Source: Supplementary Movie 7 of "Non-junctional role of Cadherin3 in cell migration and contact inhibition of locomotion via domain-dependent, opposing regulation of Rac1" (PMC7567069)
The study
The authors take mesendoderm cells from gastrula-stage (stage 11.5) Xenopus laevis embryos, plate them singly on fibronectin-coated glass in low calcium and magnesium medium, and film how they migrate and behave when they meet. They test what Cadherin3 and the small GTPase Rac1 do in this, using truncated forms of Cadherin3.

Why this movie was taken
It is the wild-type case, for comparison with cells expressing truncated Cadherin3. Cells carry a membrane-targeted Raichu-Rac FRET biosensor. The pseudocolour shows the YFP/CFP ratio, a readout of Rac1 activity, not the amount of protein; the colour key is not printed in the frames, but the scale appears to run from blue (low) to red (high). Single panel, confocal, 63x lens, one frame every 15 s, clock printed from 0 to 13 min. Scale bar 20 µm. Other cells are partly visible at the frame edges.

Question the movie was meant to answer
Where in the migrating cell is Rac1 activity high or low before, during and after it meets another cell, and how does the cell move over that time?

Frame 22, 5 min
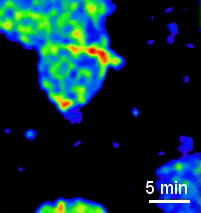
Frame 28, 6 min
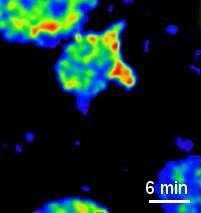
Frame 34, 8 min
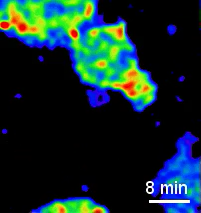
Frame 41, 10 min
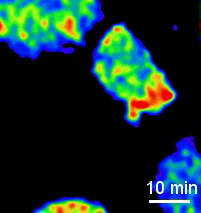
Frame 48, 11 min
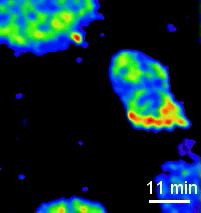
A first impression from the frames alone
A Rac1 hotspot holds nearly one place on the substrate for about 8 min while both cells' edges move around it. Seen: the spot appears about 5 µm or more inside the neighbour near 4.5 min. The neighbour's edge then draws back to it, the bridge forms there, and the bridge breaks. The spot dims around 10 min, flares from about frame 44 to 48, dims again, and a moderate spot remains at nearly the same place at 13 min. By eye it wanders only a few µm, much less than either cell's edge. Established: cadherin contacts and integrin adhesions can both recruit Rac1 activators. Inference: a site fixed to the substrate and outlasting the junction fits a long-lived fibronectin adhesion or actin focus that fires repeatedly, and that may decide where the last cell-cell link survives. The notes treat it mainly as a tension or junction signal; its fixed position is an additional clue.

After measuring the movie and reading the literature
Rac1 signal keeps returning beside a broken contact
In the one wild-type frog cell collision filmed, a high Rac1 signal kept returning to nearly one place beside the last contact before and after the cells parted, but it was not one continuous spot, similarly fixed spots occur in other slow cells, and what holds it there was not tested.

This is one event in one wild-type movie, with no adhesion, actin or cadherin marker and no raw channels, so its cause is untested. When the migrating mesendoderm cell strikes its neighbour and is pulled away, a small patch of high Rac1 FRET ratio sits at the neighbour's corner. The first reader saw one spot fixed to the substrate for about 8 min and suggested a long-lived fibronectin adhesion or actin focus.

The recurring place is real. In frames 20-53 a hot maximum lies within 1.5 µm of one position in 25 of 34 frames; a null that preserves short-lived speckle never exceeds 12, and the result survives all nine settings. Stage drift is small. The neighbour's edge withdrew about 8.5 µm during contact, and the site was hot before the link narrowed.

Three measurements cut against the stronger reading. First, it is not one continuous neighbour spot. At frame 28 the patch joins the responding cell at every smoothing tried; frame 29 agrees by a smaller margin and frame 30 is unresolved. The peak also steps about 2.4 µm inward as the link breaks and is strong near the old place again from frame 43. Second, after the cells part the place alone is only weakly supported: 10 of 15 frames against a null maximum of 9, equalling the null maximum in three of nine settings. Third, fixed sites are ordinary: 5 of 5 control cells have one above the null, without this event, although those controls are not matched. There is no demonstrable rhythm, and after frame 39 fixed-to-glass cannot be told from fixed-to-corner.

The event was seen in 0 of 2 other Rac1 movies, but neither is a fair repeat. Both carry truncated cadherin; the Movie 8 pair never parts and the Movie 9 neighbour is uniformly low.

In Xenopus neural crest, matrix adhesions near a contact disassemble soon after collision and increase on separation (PMC5988567). By inference that fits a new adhesion at the relighting better than one lasting throughout. A junctional signal alone does not explain the relighting. A ratio artefact or bright inclusion remains possible.

The paper analyses the moving cell's perimeter; Fig. 4D shows the neighbour's spot without comment. The nearest relative I opened is the intercellular actin clutch with zyxin foci in colliding hemocytes (PMC4398973). What is left is a single description of Rac1 signal returning near the last contact: a new case of a known kind.

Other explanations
1. One long-lived fibronectin adhesion or actin focus in the neighbour (first reader), about 15%. FOR: place kept while the edge withdrew about 8.5 µm. AGAINST: f28 patch joined to the responder, step at rupture; neural crest matrix adhesions near the contact start to disappear 30 s after collision and increase on separation (PMC5988567), which would better fit a new adhesion at the relight. Needs paxillin or talin: not available.
2. Tension or cadherin-junction signal only, about 10%. FOR: hot around the narrow link, step as it breaks. AGAINST: hot before the link narrows (f19) and again at f43-48 after it has gone. Needs labelled cadherin and force: not available.
3. Ratio or optical artefact, bright inclusion or stuck particle, about 15%. FOR: smoothed ratio, saturated display, no raw channels, corner geometry, fixed sites in all controls. AGAINST: blinks and steps, glass debris is low ratio, no drift. Needs raw channels: not available.
4. Chance speckle: rejected for frames 20-53; not firmly rejected for frames 39-53 alone or for any rhythm.

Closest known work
Nearest: PMC4398973 (passages read): hemocyte contact inhibition; zyxin foci at a transient intercellular actin clutch, tension, fast recoil. Same: a discrete focus between parting cells. Differs: no Rac1 readout in the passages read; no focus returning after parting there. What is left as new: one description of a Rac1 FRET patch returning near the last contact in the struck cell.
PMC5988567 (passages read): Xenopus neural crest; adhesions lost at the contact, increased on separation. Differs: adhesions and traction, not Rac1.
PMC2913244 (passages read): neural crest Rac1 FRET low at contacts, high at free edges. Opposite sign at the contact.
PMC8942371 (abstract and snippets): Rac1-GTP peaks at maximal retraction of single-cell edges. No collision.
PMC7380942, PMC4766498: search listing only, not opened.

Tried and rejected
Drift and repeated frames: excluded. Periodic pulsing: not shown. Substrate-fixed versus corner-fixed after separation: unresolved. Uniqueness of a fixed spot: rejected, 5 of 5 control cells have one above the null; two used lower thresholds, the null box is rectangular and regions were chosen afterwards, so these are not matched controls. Continuous neighbour spot: rejected at f28, weaker at f29, unresolved at f30. Movie 9 site (102,145) is interior speckle when viewed, so occupancy alone does not prove a structure. Movie 8 as a second separation: pair never parts.

